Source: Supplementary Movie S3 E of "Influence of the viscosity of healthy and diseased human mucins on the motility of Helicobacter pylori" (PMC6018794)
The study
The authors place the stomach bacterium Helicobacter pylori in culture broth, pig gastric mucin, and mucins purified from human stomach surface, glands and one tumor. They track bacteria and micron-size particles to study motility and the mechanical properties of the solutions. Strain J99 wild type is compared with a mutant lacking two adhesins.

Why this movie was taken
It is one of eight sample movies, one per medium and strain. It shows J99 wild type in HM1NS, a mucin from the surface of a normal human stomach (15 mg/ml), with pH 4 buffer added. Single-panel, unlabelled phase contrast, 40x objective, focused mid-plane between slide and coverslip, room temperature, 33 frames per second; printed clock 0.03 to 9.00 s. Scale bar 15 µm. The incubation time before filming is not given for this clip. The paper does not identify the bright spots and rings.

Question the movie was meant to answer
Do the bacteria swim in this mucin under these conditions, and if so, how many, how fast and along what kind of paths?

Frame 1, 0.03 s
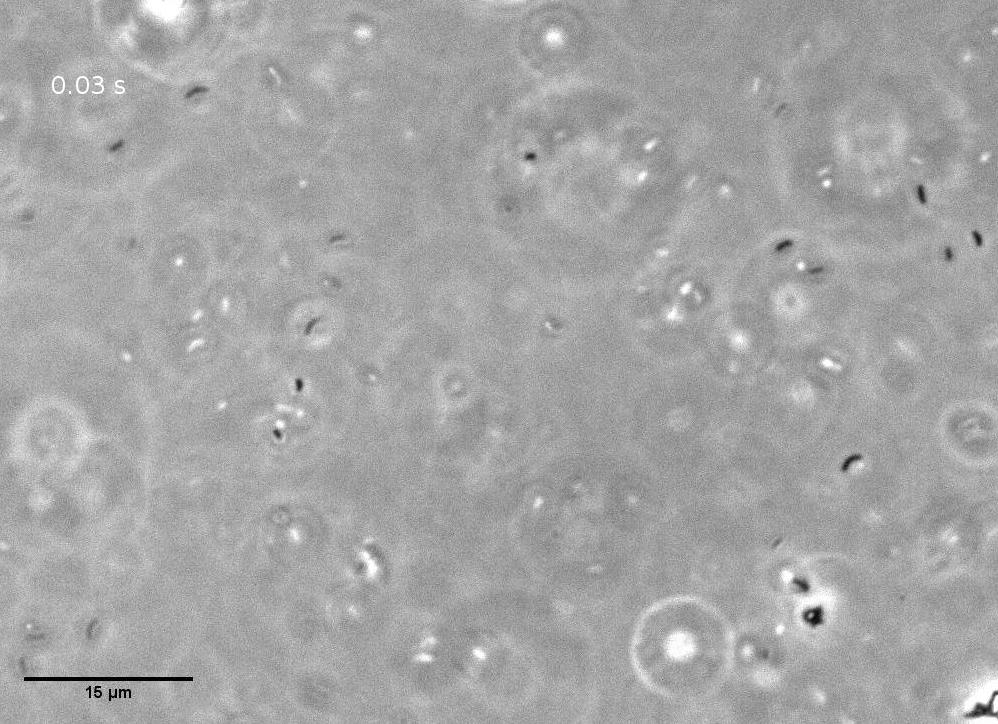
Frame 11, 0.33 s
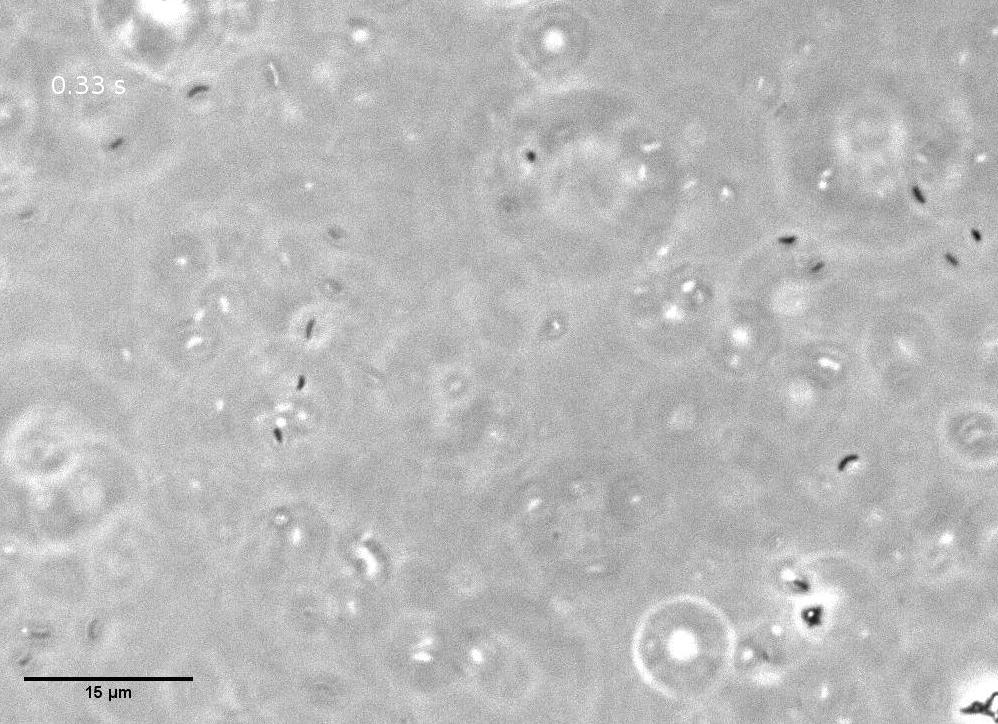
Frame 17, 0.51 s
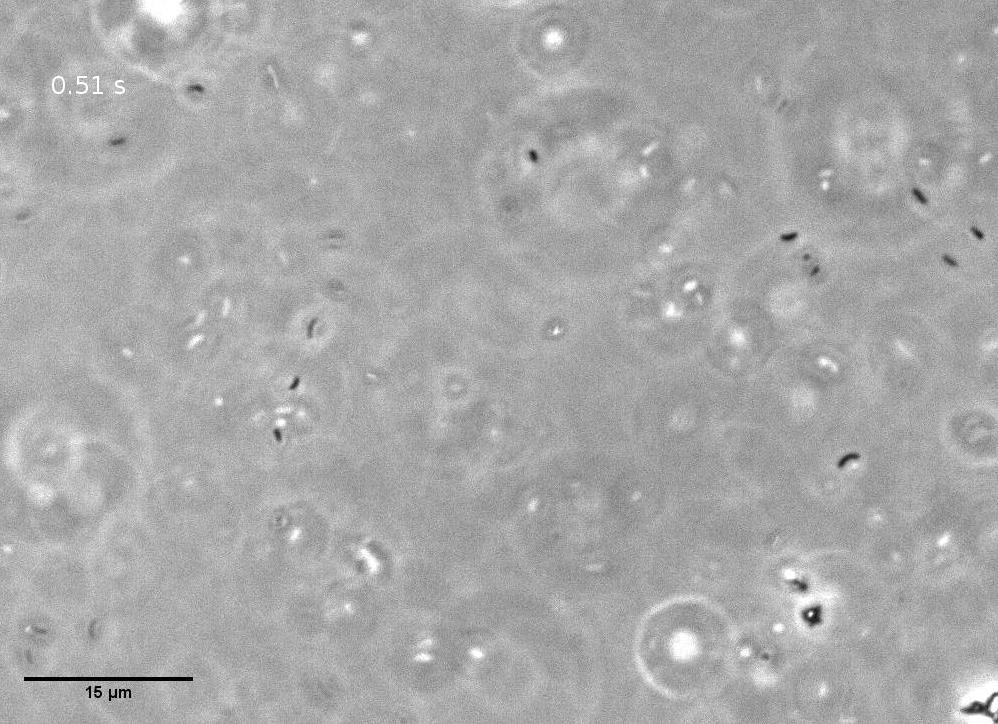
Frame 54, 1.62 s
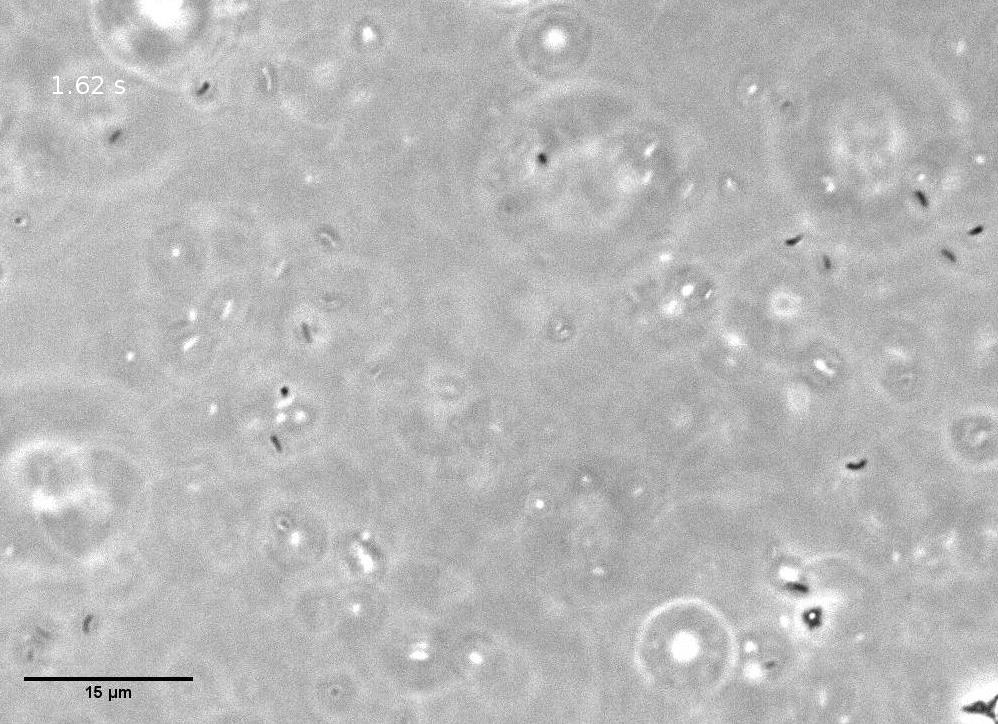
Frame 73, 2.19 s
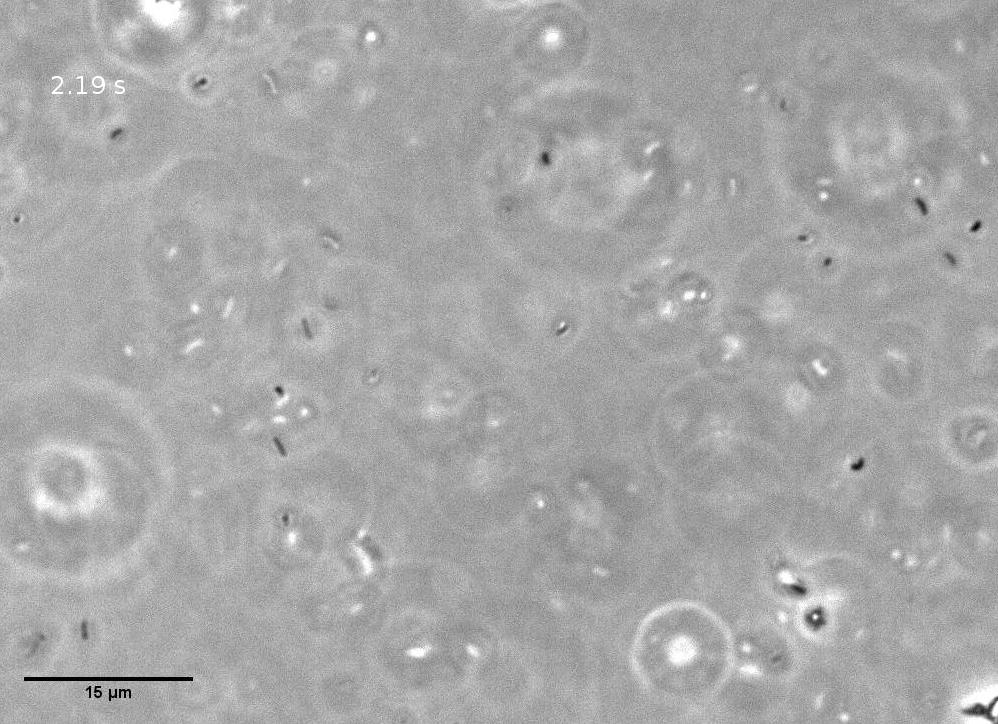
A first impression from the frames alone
The large defocused body appears to circle repeatedly, about once every 4 s. Seen in frames: read by eye from the close-ups, the bright ring moves down, right, up and left, then repeats the sequence in the same sense. It is furthest left near 1 s, 5 s and 9 s, and furthest right near 3 s and 7 s. The loop is roughly 3 µm across. A second soft disc beside it is clear at about 0-1.5 s, weak or absent at about 1.8-3.1 s, back at about 3.4-5 s, absent again, and back from about 8 s. That gives two signals with a similar recurrence time. The earlier notes said the object only changed outline while staying put, which misses this. The column rods and nearby spots do not follow the loop, so stage motion is unlikely. Inference: thermal motion has no preferred period or sense, so a multi-part aggregate may be turned by one or more attached bacteria whose flagella still work, or may swing around an anchor. If so, some motor activity goes into rotating a clump and would be missed by counting free swimmers. Caveats: only a little over two cycles, a defocused object of unknown identity, and positions estimated by eye.

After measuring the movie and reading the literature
One out-of-focus body loops twice in mucin
In a film of Helicobacter in human stomach mucin, one round out-of-focus body of unknown identity makes two loops in the same direction, about 4 seconds each, while other bodies in view do not; what drives it was not seen.

One body in one clip makes two loops. That is the whole count. The tests that would show why (a motor-dead strain, a sharp or stained view of the body, a longer film) do not exist in these files, so the cause is untested.

What is seen. The bright defocused ring, tracked through all 300 frames, drifts down for about 1.2 s and then makes two loops in the same sense, each about 4.0 s, radius 1.3 µm, at a steady 2 µm/s. A second tracker gives the same period. Twelve other bodies move 9 to 60 times less in mean square over 1 s and share no loop, so the stage is not moving; the constant ring size argues against a focus effect. No looping body appears among 404 held patches in five other movies.

What fails. The soft disc is not a second clock: the ring covers it and uncovers it (r = -0.83), and the disc does not follow the ring. So a clump turning as a whole is not what the pixels show. One measurement cuts against my first account of still neighbours: the small rim spot follows the ring sideways (r = 0.96) with a third of its excursion, though not vertically. That may be glow, or a real link.

Is it more than chance? Brownian and tethered thermal walks never matched in 5000 runs each. A smooth walk turning left or right at random matched the recurrence in 0.1-0.9% of runs; allowing for 13 bodies looked at, 1-12%. Its loop area alone is unremarkable. Two cycles cannot settle it.

Why might it loop? My best guess, at 45%, is flagellar push from one or few attached cells; bacteria on beads do this. But no cell is resolved on the body. The main rival is a single defocused cell, anchored or circling, which the same laboratory has shown for J99 in pig mucin at pH 4; then nothing is new.

The source paper plots speeds, turning angles and bead motion but no paths or circling bodies, and reports no enhanced bead motion in HM1NS. It is inconsistent on motility there: about 4% in Table 2 as extracted, about 46-65% in Fig. 5f. The idea that motor activity is being missed therefore rests on one unidentified body, and says nothing about how much.

A longer focused, membrane-stained film of such bodies beside a motor-dead strain would decide it.

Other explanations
1. A single defocused H. pylori anchored by its flagella or swimming in a tight circle: about 27%. For: J99 does both in pig mucin at pH 4 (PMC10673263); 2 µm/s lies within the HM1NS cell speed range (Fig. 4a). Against: ring looks stronger and wider than rings of other defocused cells here; HM1NS did not gel at pH 4; Fig. 4c shows HM1NS reorientations mostly near 0 deg, which does not favour tight turning.
2. Chance in a smoothly moving body: about 15%. For: two cycles, chosen after looking, corrected p up to 0.12. Against: a check nulls and a check MSD.
3. Body swung about, or linked to, the rim spot or another anchor, or carried by a hidden turning cell: about 10%. For: rim spot x follows the ring (r = 0.96). Against: its y does not (r = -0.58); the disc does not follow; a purely passive tether fails the OU test (0/5000).
4. Stage, focus or tracker artefact: about 3%. Against: checks.
Circling beside the glass falls under rival 1; the 0.12 mm spacer and mid-plane focus disfavour it, but the body's depth is unknown.

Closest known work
Nearest: PMC10673263 (opened). Same group and strain; in pig mucin at pH 4 a J99 cell rotates about a point at its flagella, and one of a pair swims in a small circle. Same: confined circling in mucin at pH 4. Left as new: only that the looping thing here is a large-looking defocused body in human mucin, n = 1, and if it is a single cell nothing is new.
PMC5604384 (opened): beads driven by attached bacteria trace helices; circles in the model without reaction torque. Same: proposed mechanism. Differs: engineered, other bacteria, mean 10.9 µm/s.
Not opened, abstracts in search only: PMC5247751 and PMC7918695 (H. pylori aggregation by mucin or TFF1), PMC7834020 (H. pylori near surfaces), PMC13086583 (flagellar torque powers discs).

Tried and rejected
Net heading turn does not single out the ring: jiggling neighbours reach up to 954 deg in size and 14% of Brownian runs met a check's thresholds. Loop area alone does not beat a persistent walk (p 0.11-0.44). A check's patch tracker had a bug (rerun); a check's autocorrelation peak was faulty (redone); its spot and disc followers jumped onto the ring (redone only where clear of it, a check: disc independent, rim spot x correlated 0.96). A check returned no output (rerun). Self-rotation was inconclusive. Held tracks in other movies with large area but no recurrence include one of 24 µm² in H and about 5 µm² in A and F; those tracks were not inspected individually.

